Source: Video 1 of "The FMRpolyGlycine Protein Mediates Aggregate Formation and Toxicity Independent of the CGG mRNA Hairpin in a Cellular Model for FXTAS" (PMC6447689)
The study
FXTAS is a neurodegenerative disorder caused by an expanded CGG repeat in the 5′ UTR of the FMR1 gene. The repeat can be translated into a polyglycine protein, FMRpolyG. The authors express GFP-tagged FMRpolyG in cultured cells from two plasmids, one with the native CGG repeats (wtHP-99Gly-GFP, whose mRNA is predicted to form a hairpin) and one with the repeats replaced by other glycine codons (mutHP-90Gly-GFP), and compare the effects on the cells.

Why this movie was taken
It is the long-term live recording of HEK293 cells transiently transfected with wtHP-99Gly-GFP; a separate movie covers the other plasmid. Green is the GFP-tagged FMRpolyG protein; the grey image is transmitted light and shows all cells. Single panel, one field, one image every 4 min for about 24 h. Imaging began 90 min after transfection; the red clock at upper right shows imaging time, not time since transfection. Scale bar 30 µm.

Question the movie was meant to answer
When after transfection does GFP-tagged protein become visible, in which cells, and how is it distributed within them over time?

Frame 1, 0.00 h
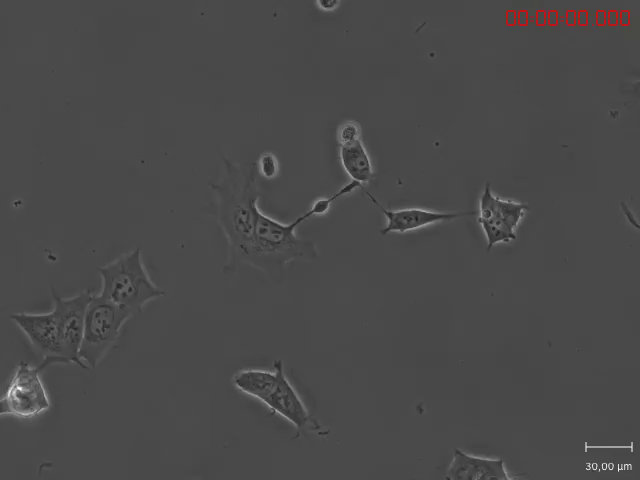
These are HEK293 cells given a plasmid whose transcript carries an expanded CGG repeat, and none has yet made detectable FMRpolyG. To do so, a cell must take up the DNA, get it into the nucleus, transcribe it and export the mRNA. Ribosomes must then read through the repeat, which is predicted to fold into a hairpin, in the glycine frame; in other work this usually starts at a near-cognate codon upstream of the repeat. The GFP tag then needs time to fold and mature. In FXTAS and in other cell models, the polyglycine protein gathers into inclusions, often nuclear, so the movie asks which cells make it, when, and whether it stays diffuse or aggregates.

At 90 min after transfection no cell shows GFP signal, as expected if these steps are still under way; protein below detection cannot be excluded. Most cells look healthy: they are sparse, attached and spread, with clear nuclei holding several dark, phase-dense nucleoli, and some reach neighbours through thin processes. The close pairs and small groups are probably sisters from recent divisions. A few small rounded bodies and one bright, contracted cell at the edge of a group may be poorly attached, stressed or dying, but this predates any visible FMRpolyG. Transmitted light cannot tell which cells took up plasmid.

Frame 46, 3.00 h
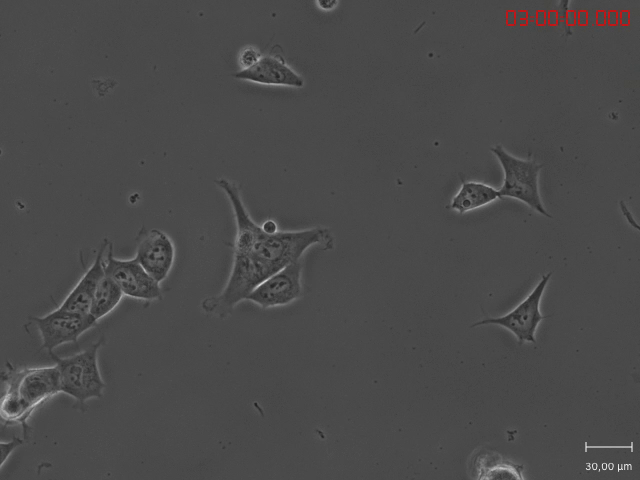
At 4.5 h after transfection, the cells still have no detectable FMRpolyG. Plasmid entry into the nucleus, transcription, repeat translation or GFP maturation may still be limiting, and the frames cannot say which.

Meanwhile the cells are motile, repeatedly extending and withdrawing protrusions, probably through actin assembly, myosin contraction and turnover of adhesions. The lower pair first crawls toward the other cells, then separates: one cell joins the left-hand group by about 2.5 h, and the other appears to settle against the central group by 3 h. Contacts are therefore labile, and position cannot be used to identify a cell later. Cells on the right contract and round near 1.3 h, spread again by 1.6 h, and some round once more near 2.4 h, with no clear division, so brief rounding here does not mean death.

The bright, contracted cell noted earlier at the left-hand group now looks more like overlapping cells, since flat cells with clear nuclei emerge from it; a bright rounded body remains. With no visible GFP, this behaviour is a baseline for judging later effects.

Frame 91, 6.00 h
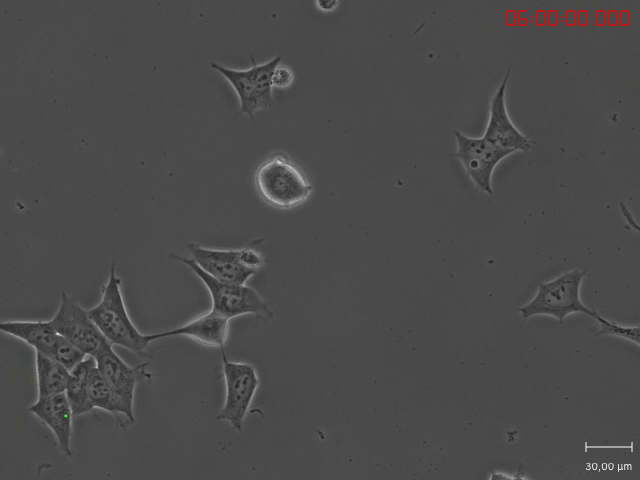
FMRpolyG first becomes detectable about 7 h after transfection, and it is already concentrated in one cell. A faint focus appears at 5.47 h at the bottom of the left-hand group, where a smooth cell has rounded up against a rough, blebbing partner. The partner pulls away by 5.6 h, and the smooth cell keeps the focus and spreads again by 5.9 h. Its nucleoli stay visible throughout, which argues against this being a mitosis. The focus brightens several-fold between 5.5 and 6 h with no diffuse signal, so the protein probably clusters soon after synthesis, though a dim soluble pool could be missed. Once the cell flattens, the focus lies beside its nucleus, so the protein is collecting in juxtanuclear cytoplasm rather than in the nucleus. Growing intensity favours accumulation, but one focus cannot yet exclude a fluorescent particle.

The focus has not stopped its host from spreading. Other cells without visible GFP keep migrating and exchanging contacts. In the left-hand group, a rounded cell is followed by two small adjacent cells near 4.5 h, probably a division. In the centre, a spread body with two nuclei rounds up as one unit, perhaps a binucleate cell entering mitosis or detaching.

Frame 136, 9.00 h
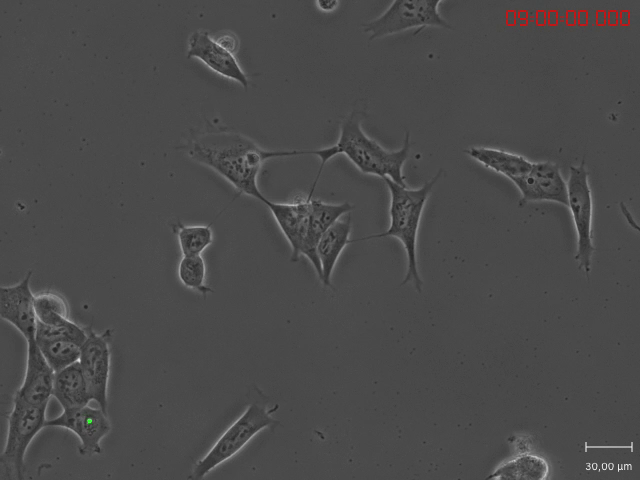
The expressing cell keeps adding FMRpolyG to a single inclusion, whose signal nearly triples between 6 and 9 h while no diffuse signal or second focus appears. Newly made protein probably joins the existing aggregate as fast as it is translated; fusion of foci too dim to see is possible. The growth, and the focus travelling with the cell as it moves, argue against a stray particle. The inclusion stays in the cytoplasm: in the flattened host it lies outside the nucleus through most of the interval, and from about 7.7 h it sits among perinuclear granules. In other work, aggresomes gather at this kind of site beside the centrosome [PMC1750924], but nothing here marks the centrosome. The host still spreads and crawls, so there is no visible toxicity yet. At 10.5 h after transfection no other cell is positive, suggesting rare or delayed expression.

The rounded, possibly binucleate central cell was entering mitosis, not detaching: it is spherical by about 6.2 h, cleaves near 6.87 h, and two flat progeny appear by 7.13 h beside two neighbours, one of which then rounds. By 9 h that cluster has pulled apart, leaving thin tethers, probably retraction fibres.

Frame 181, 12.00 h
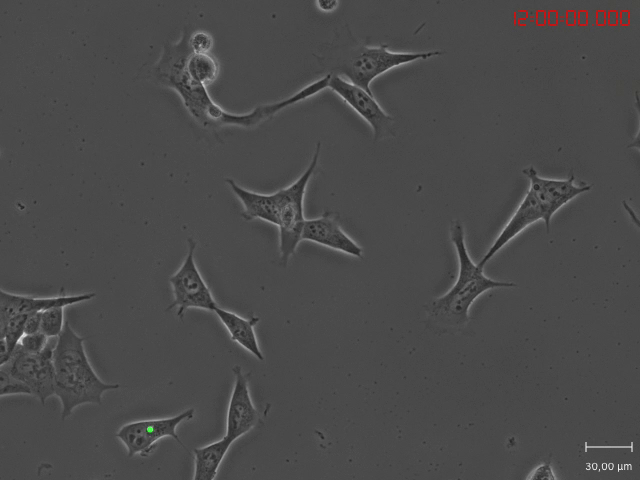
The expressing cell still holds its FMRpolyG in one compact inclusion, whose signal rises by about half between 9 and 12 h, so net deposition continues but adds proportionally less than before. No second focus or diffuse signal appears, consistent with an existing aggregate capturing new protein, though a dim soluble pool could be missed. The inclusion lies against the edge of the nucleus, in a granule-rich zone of cytoplasm. Its host leaves the left-hand group by about 10.5 h, crawls away and briefly touches neighbours near 11.5 h, so adhesion and motility still work.

GFP-negative cells keep cycling. The solitary elongated cell nearby is spherical at 10.53 h and cleaved by 11 h, and its daughters flatten within minutes and then touch the expressing cell. A central cell rounds by 10.8 h and cleaves near 11.13 h, and a round cell in the left-hand group probably divides by about 11.7 h. In other work, transfected plasmid reaches the nucleus mainly as the envelope re-forms at the end of mitosis [PMC8776997], yet these progeny show no signal so far. At 13.5 h after transfection, only one cell is positive.

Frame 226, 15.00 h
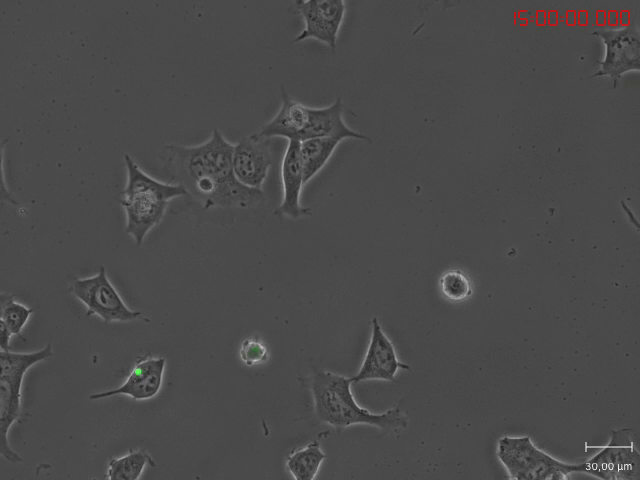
A second cell becomes GFP-positive in a very different state from the first: its signal is diffuse. In the slender, edge-blebbing cell of a nearby pair, a trace of diffuse signal at the detection limit appears from about 12.7 h and is clear by 13.20 h (14.7 h after transfection), while the cell is still elongated. Within the next 4 min the cell lets go of its sister and collapses into a small, blebbing sphere, and its signal then keeps rising. Because signal preceded the collapse, shrinkage or death did not create it; soluble FMRpolyG is the likelier source, though autofluorescence is not excluded. The body neither divides nor respreads by 15 h. It may be dying, or it may be alive and poorly attached, and one such cell cannot establish toxicity.

The inclusion-bearing host keeps crawling and changing shape, so carrying an aggregate is compatible with survival for at least nine hours. By 14–15 h its inclusion lies between the nucleus and the cell margin, clearly in the cytoplasm.

GFP-negative cells keep dividing: a sphere on the upper group at 12.53 h probably cleaves by 12.7 h. A right-hand cell rounds, respreads and rounds again without visible cleavage.

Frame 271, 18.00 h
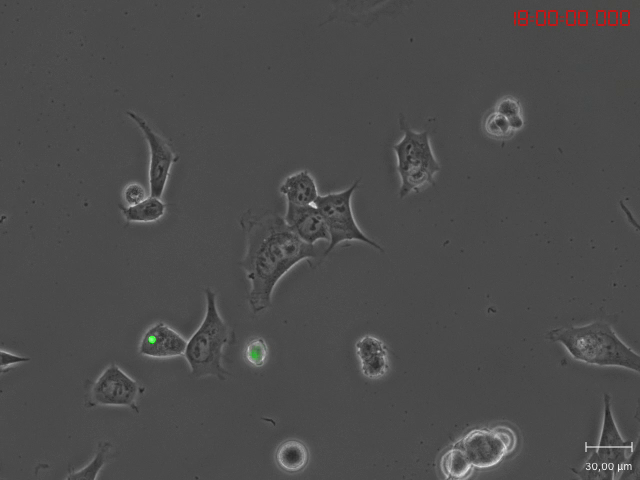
At 19.5 h after transfection, FMRpolyG is still visible in only two cells, and they remain different. The motile host keeps one compact cytoplasmic inclusion that grows only slightly, so visible growth has slowed; lower synthesis or balancing turnover could explain this. The cell becomes more compact but still moves and contacts a neighbour. It has carried the inclusion for about twelve hours without visibly dividing, which is too short to infer arrest.

The second cell stays shrunken and blebbing in place, yet its diffuse signal roughly doubles between 15 and 18 h while the body stays about the same size. Concentration by shrinkage cannot explain this. Continued synthesis or GFP maturation fits better and would suggest a cell that is still alive, although rising autofluorescence in a dying cell remains possible.

GFP-negative cells keep cycling. The right-hand cell that rounded repeatedly becomes a smooth sphere by 16.53 h and cleaves at about 17.27 h, so its earlier failure to divide was only a delay. An upper-right cell rounds by 17 h and forms about three lobes by 18 h, either an abnormal division or blebbing daughters. Swollen, rounded cells at the lower right could be dividing or detaching.

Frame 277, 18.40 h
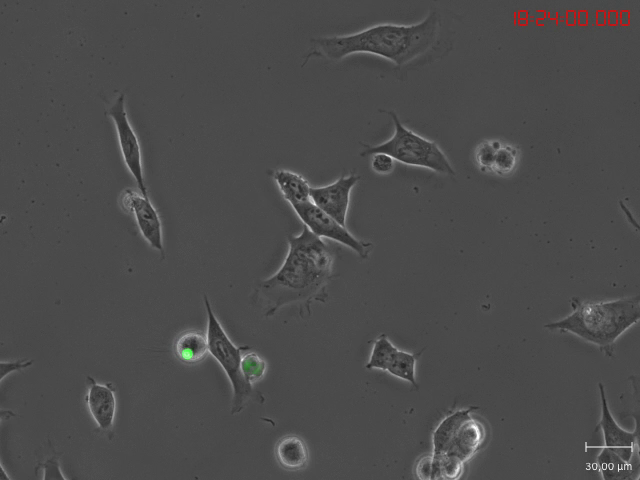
The inclusion-bearing cell withdraws from the substrate and rounds up, its clearest shape change since FMRpolyG appeared. It narrows to a teardrop by 18.13 h, still joined to its GFP-negative neighbour, and is nearly spherical by 18.3–18.4 h, leaving fine threads behind that are probably retraction fibres. This smooth rounding fits mitotic entry, as in untagged cells here, but detachment or early death cannot be excluded before cleavage, blebbing or respreading. The single inclusion stays intact and sits at the cell's extreme edge from 18.13 h, as expected of the cytoplasmic body it already was. Its signal roughly doubles within about 20 minutes as the cell rounds, but rounding can shift focus, so this need not mean new synthesis.

The second positive cell keeps blebbing and its diffuse signal becomes patchier. The same neighbour now touches it too, without gaining visible FMRpolyG.

Among GFP-negative cells, a rough, rounded mass flattens into two adjoining cells, probably daughters. The three-lobed cell shows two main lobes with changing small blebs, so blebbing daughters now seem likelier than three-way division.

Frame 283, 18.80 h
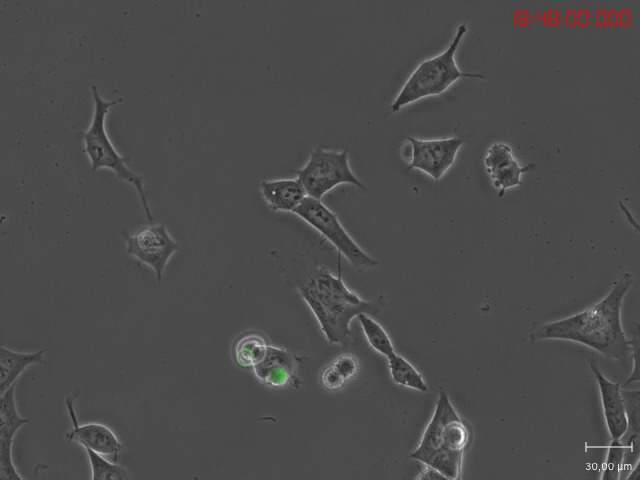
The rounded inclusion-bearing cell loses more of its hold on the substrate and, by 18.80 h, seems to lift or ride up against its GFP-negative neighbour. It stays spherical without cleaving through 18.73 h. In the next frame both the cell and its inclusion turn into rings, as expected from moving out of focus, so the dim FMRpolyG ring does not show that the aggregate dissolved. The focus-dependent changes in apparent inclusion size also argue against reading the earlier enlargement as new synthesis. The cell remains smooth and does not bleb, and about half an hour is short for mitosis, so mitotic rounding is still the simplest reading; the lifting leaves detachment possible.

The second positive cell keeps blebbing while its diffuse signal shifts in shape.

A GFP-negative sphere nearby cleaves within four minutes, by 18.47 h, and its daughters are still round at 18.80 h. The older daughter pair elongates, still joined, and reaches the large central cell. The lobed upper-right cell extends small protrusions from 18.60 h, either early respreading or continued blebbing.

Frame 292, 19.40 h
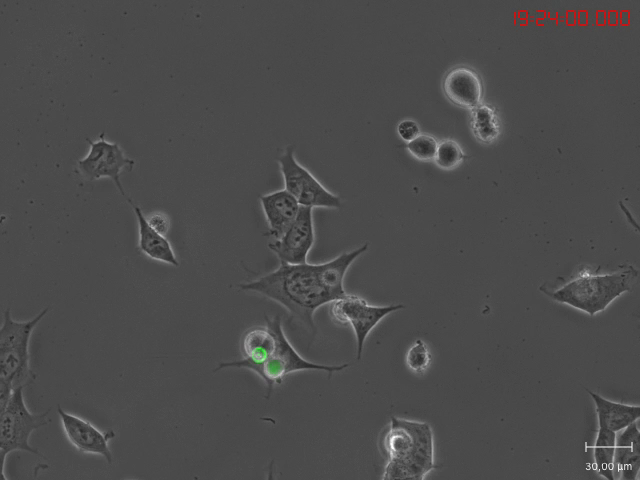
The inclusion-bearing cell remains a smooth, unblebbed sphere for about an hour without cleaving or respreading, which fits a prolonged mitosis but does not prove it. A GFP-negative cell in the upper right is quicker, rounding by 18.93 h and cleaving by 19.33 h. Detachment without division is the alternative. Its FMRpolyG stays in one compact body; the signal tightens as the body comes closer to focus and turns toward the neighbour, so the brightening need not mean new synthesis.

The second positive cell blebs less and becomes a smoother, smaller sphere with diffuse signal. Fading blebs and a signal that has not been lost do not look like a cell breaking apart, but its viability stays open. Their shared neighbour spreads long processes, showing no harm and no visible FMRpolyG.

Shrinkage is not confined to visible expressers: one elongated daughter breaks from its sister by 19.07 h and becomes small and rough by 19.40 h. The uppermost cell retracts and rounds, perhaps for mitosis, while the lobed cell keeps blebbing, arguing against early respreading.

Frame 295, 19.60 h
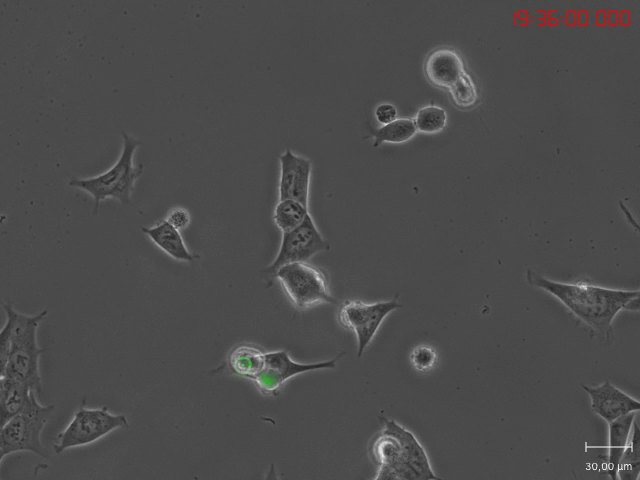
The inclusion-bearing cell still neither divides nor respreads, more than 70 minutes after rounding, so its mitosis, if that is what this is, is slow; detachment remains possible. Its FMRpolyG ring widens and dims while the cell body also shows defocus rings, so the aggregate is probably moving farther from the focal plane rather than dissolving. The shared neighbour withdraws its other processes by 19.53 h, keeping one long extension, and both positive bodies shift with it, suggesting they adhere to or lie on it. The second body's diffuse signal now overlaps the neighbour's edge; uptake cannot be excluded, but overlap explains this more simply.

GFP-negative cells also reshape quickly. The large central cell retracts and thickens by 19.60 h as its nuclear detail fades, perhaps entering mitosis. A cell in the group above it rounds but keeps clear nucleoli, so it may only be losing adhesion. The newly divided upper-right daughters start respreading within minutes, whereas the small, rough daughter stays round, its fate still open.

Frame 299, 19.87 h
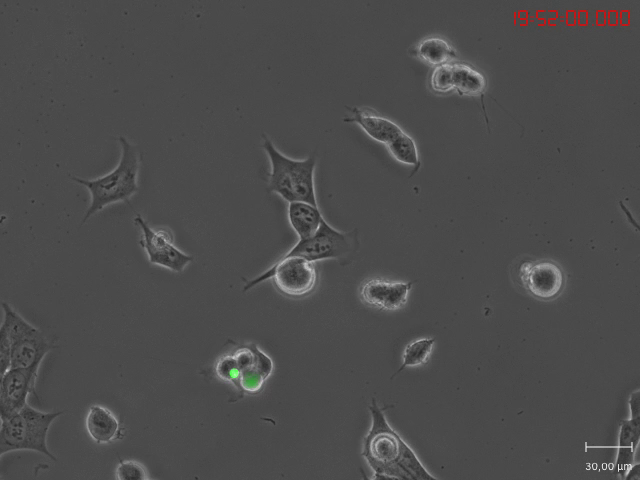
The inclusion-bearing cell most likely divides. A second rounded lobe emerges at 19.67 h, and by 19.73 h two similar bodies lie side by side, about 80 minutes after rounding. Neither has respread, so fragmentation of a dying cell is still possible. The FMRpolyG body stays single and returns to sharp focus, confirming that its ring was defocus, not dissolution. It lies at the edge of one lobe, so if this is division, one daughter probably inherits the whole aggregate. The second positive cell stays round and diffuse; the shared neighbour abruptly pulls in its long process by 19.87 h.

Among GFP-negative cells, the large central cell becomes a sphere without visible nuclear detail, consistent with mitosis. The far-right cell rounds within about 12 minutes, and the uppermost sphere probably cleaves by 19.87 h. The small, rough daughter extends processes from 19.80 h, so it had not failed, whereas its sister now contracts.

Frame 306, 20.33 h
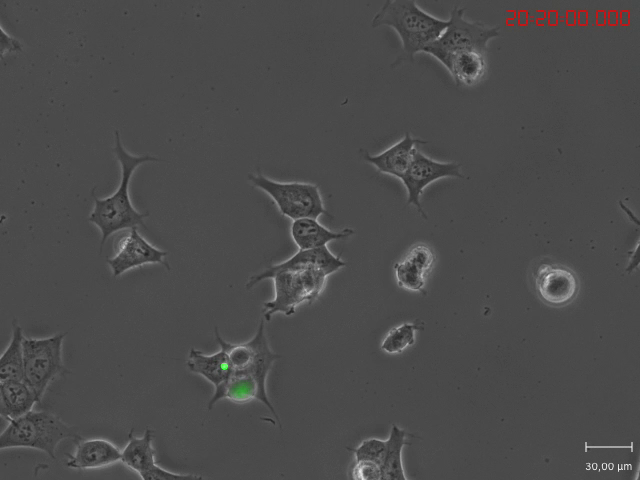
The inclusion-bearing cell's progeny start to recover, which strengthens the case for division over fragmentation. The lobe holding the FMRpolyG body begins flattening by about 20.13 h, and by 20.33 h it is a spread cell with processes and an apparent nucleus. The other lobe stays round over the shared neighbour, so its fate is open. All visible aggregate goes to one daughter, probably because a single compact body cannot be shared out. It appears smaller as its host flattens, but changing focus could explain this. So an inclusion does not prevent readhesion, though the roughly 80-minute rounding may have been slowed. The second positive body remains round and diffuse while the neighbour beneath re-extends its processes.

Among GFP-negative cells, the large central sphere cleaves between 20.13 and 20.20 h and its progeny flatten within minutes, confirming mitosis. The far-right sphere remains uncleaved with a small bleb. One daughter of the older upper-right pair rounds briefly and respreads, while the two failing-looking sisters keep changing shape without spreading stably.

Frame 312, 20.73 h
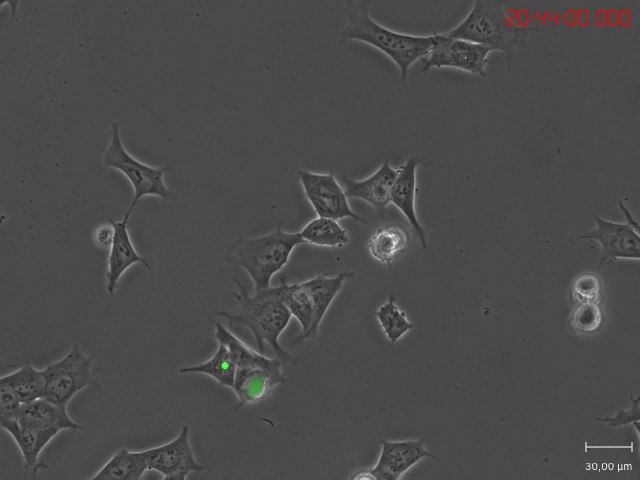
Both halves of the inclusion-bearing cell now appear to have respread, the strongest sign yet that it divided rather than fragmented. The lobe without visible FMRpolyG, still round at 20.47 h, loses its outline by about 20.60 h and seems to flatten against the shared neighbour, although overlap makes the boundaries and cell count uncertain. Its sister stays spread, extends a process and keeps one compact inclusion, so inheritance of the visible aggregate remains one-sided. The second positive body is still round, with a diffuse but more uneven signal. About 22 h after transfection, no other cell is visibly positive.

The GFP-negative far-right sphere cleaves between 20.67 and 20.73 h, nearly an hour after rounding. Slow mitosis therefore also occurs without visible FMRpolyG, which weakens the inclusion as the explanation for its host's 80-minute rounding. The large central cell's progeny separate into two flat cells. Of the two struggling sisters, one becomes rounder while the other rounds and then grows short protrusions, so neither has stably recovered.

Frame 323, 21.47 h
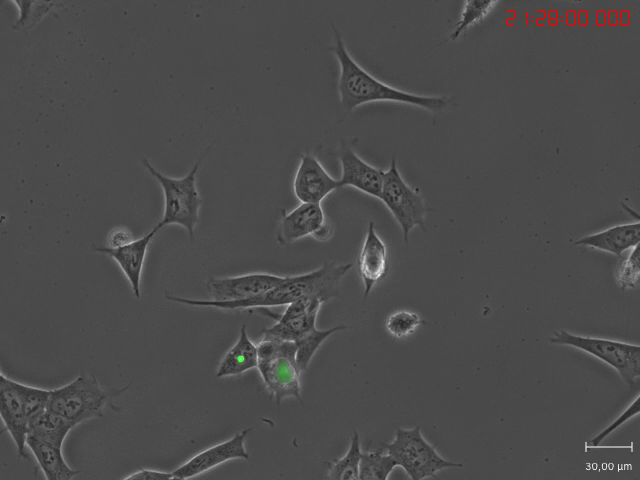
The FMRpolyG-bearing daughter stays viable and motile. Its boundary merges with the neighbour's near 21.07 h, but by 21.20 h it is again a separate spread cell, keeping one compact inclusion of roughly unchanged size. Nearly 23 h after transfection, no new cell is positive.

The second positive body changes shape like a living cell, though crowding prevents certainty. Its round outline fades around 21 h while its diffuse signal stretches into a tapered tail; the signal then lies inside a rounded cell at 21.20 h that flattens by 21.47 h. Respreading of a live cell would explain this, and so would a body deformed or engulfed by its neighbour. A small granular, GFP-negative body passes from the upper pair to a nearby cell by 21.07 h, so living cells here can carry such bodies.

The far-right daughters begin flattening by 20.87 h and separate, so their slow mitosis still ended in recovery. The struggling sisters instead alternate between rounding and respreading; by 21.47 h one is spindle-shaped and the other round again.

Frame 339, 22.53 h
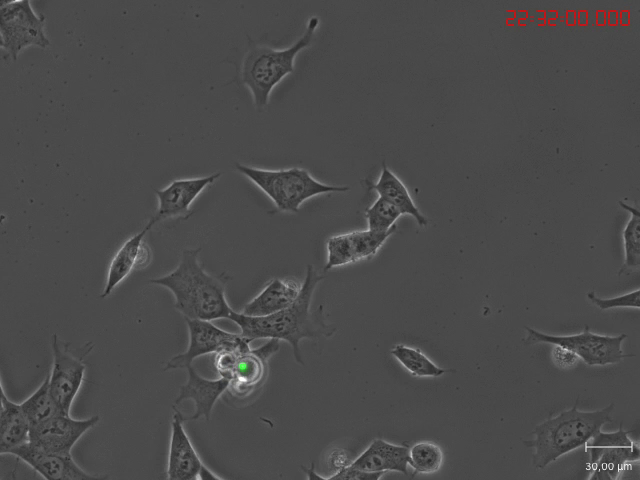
The inclusion-bearing daughter gives up its spread state late in this interval. It is still spread and ruffling until about 21.9 h, contracts from 22.0 h and is small by 22.13 h. From 22.40 h its FMRpolyG inclusion shifts from this small cell over an adjacent rounded, haloed body, where by 22.53 h it overlaps what remains of the diffuse signal. The inclusion remains single and compact, but crowding hides which cell owns it. The host may be rounding, detaching or crawling beneath the others, and a flat GFP-negative-looking cell spreading from beneath could be a neighbour or part of the host. Aggregate transfer cannot be shown.

The second positive cell rounds again from 21.67 h, flattens near 22.00 h, then forms a bright sphere by 22.20 h. This cycling favours a live but poorly adherent cell over a corpse, though a neighbour carrying a dying body is still possible. Its diffuse signal almost vanishes within 20 minutes as it rounds and lifts, too fast for protein turnover, so defocus is the likely cause.

Of the two GFP-negative struggling sisters, one rounds and then joins a group as a flat cell, while the other spreads, rounds and respreads. Unstable adhesion is therefore not specific to visible expressers. At 24 h after transfection, no new cell is positive.

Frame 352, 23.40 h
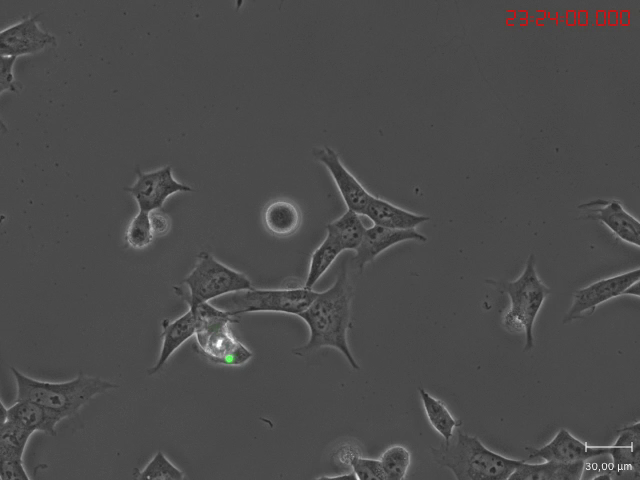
The FMRpolyG inclusion emerges from the crowd in a tapered, spread cell from 22.67 h, so its carrier is attached and mobile. This is probably the same daughter, having crawled beneath the rounded cells, but its outline was hidden from about 22.4 to 22.6 h and transfer to another cell cannot be excluded. The carrier shortens after 23.13 h and tucks back against the crowded cluster by 23.40 h. The aggregate moves with it as one compact body of roughly constant size, so it probably neither fragments nor grows much.

Only a trace of diffuse signal remains, in the bright, rounded cluster beside it, whose shape keeps changing and which probably lies out of focus. The flat GFP-negative-looking cell beneath disappears by 22.93 h, probably by contracting into this cluster, so ownership of the diffuse signal remains unresolved.

Among GFP-negative cells, the solitary upper-central cell rounds within about eight minutes into a smooth sphere without nuclear detail, probably entering mitosis. A lower-right cell rounds by 23.27 h and respreads by 23.40 h. About 25 h after transfection, no new cell is positive.

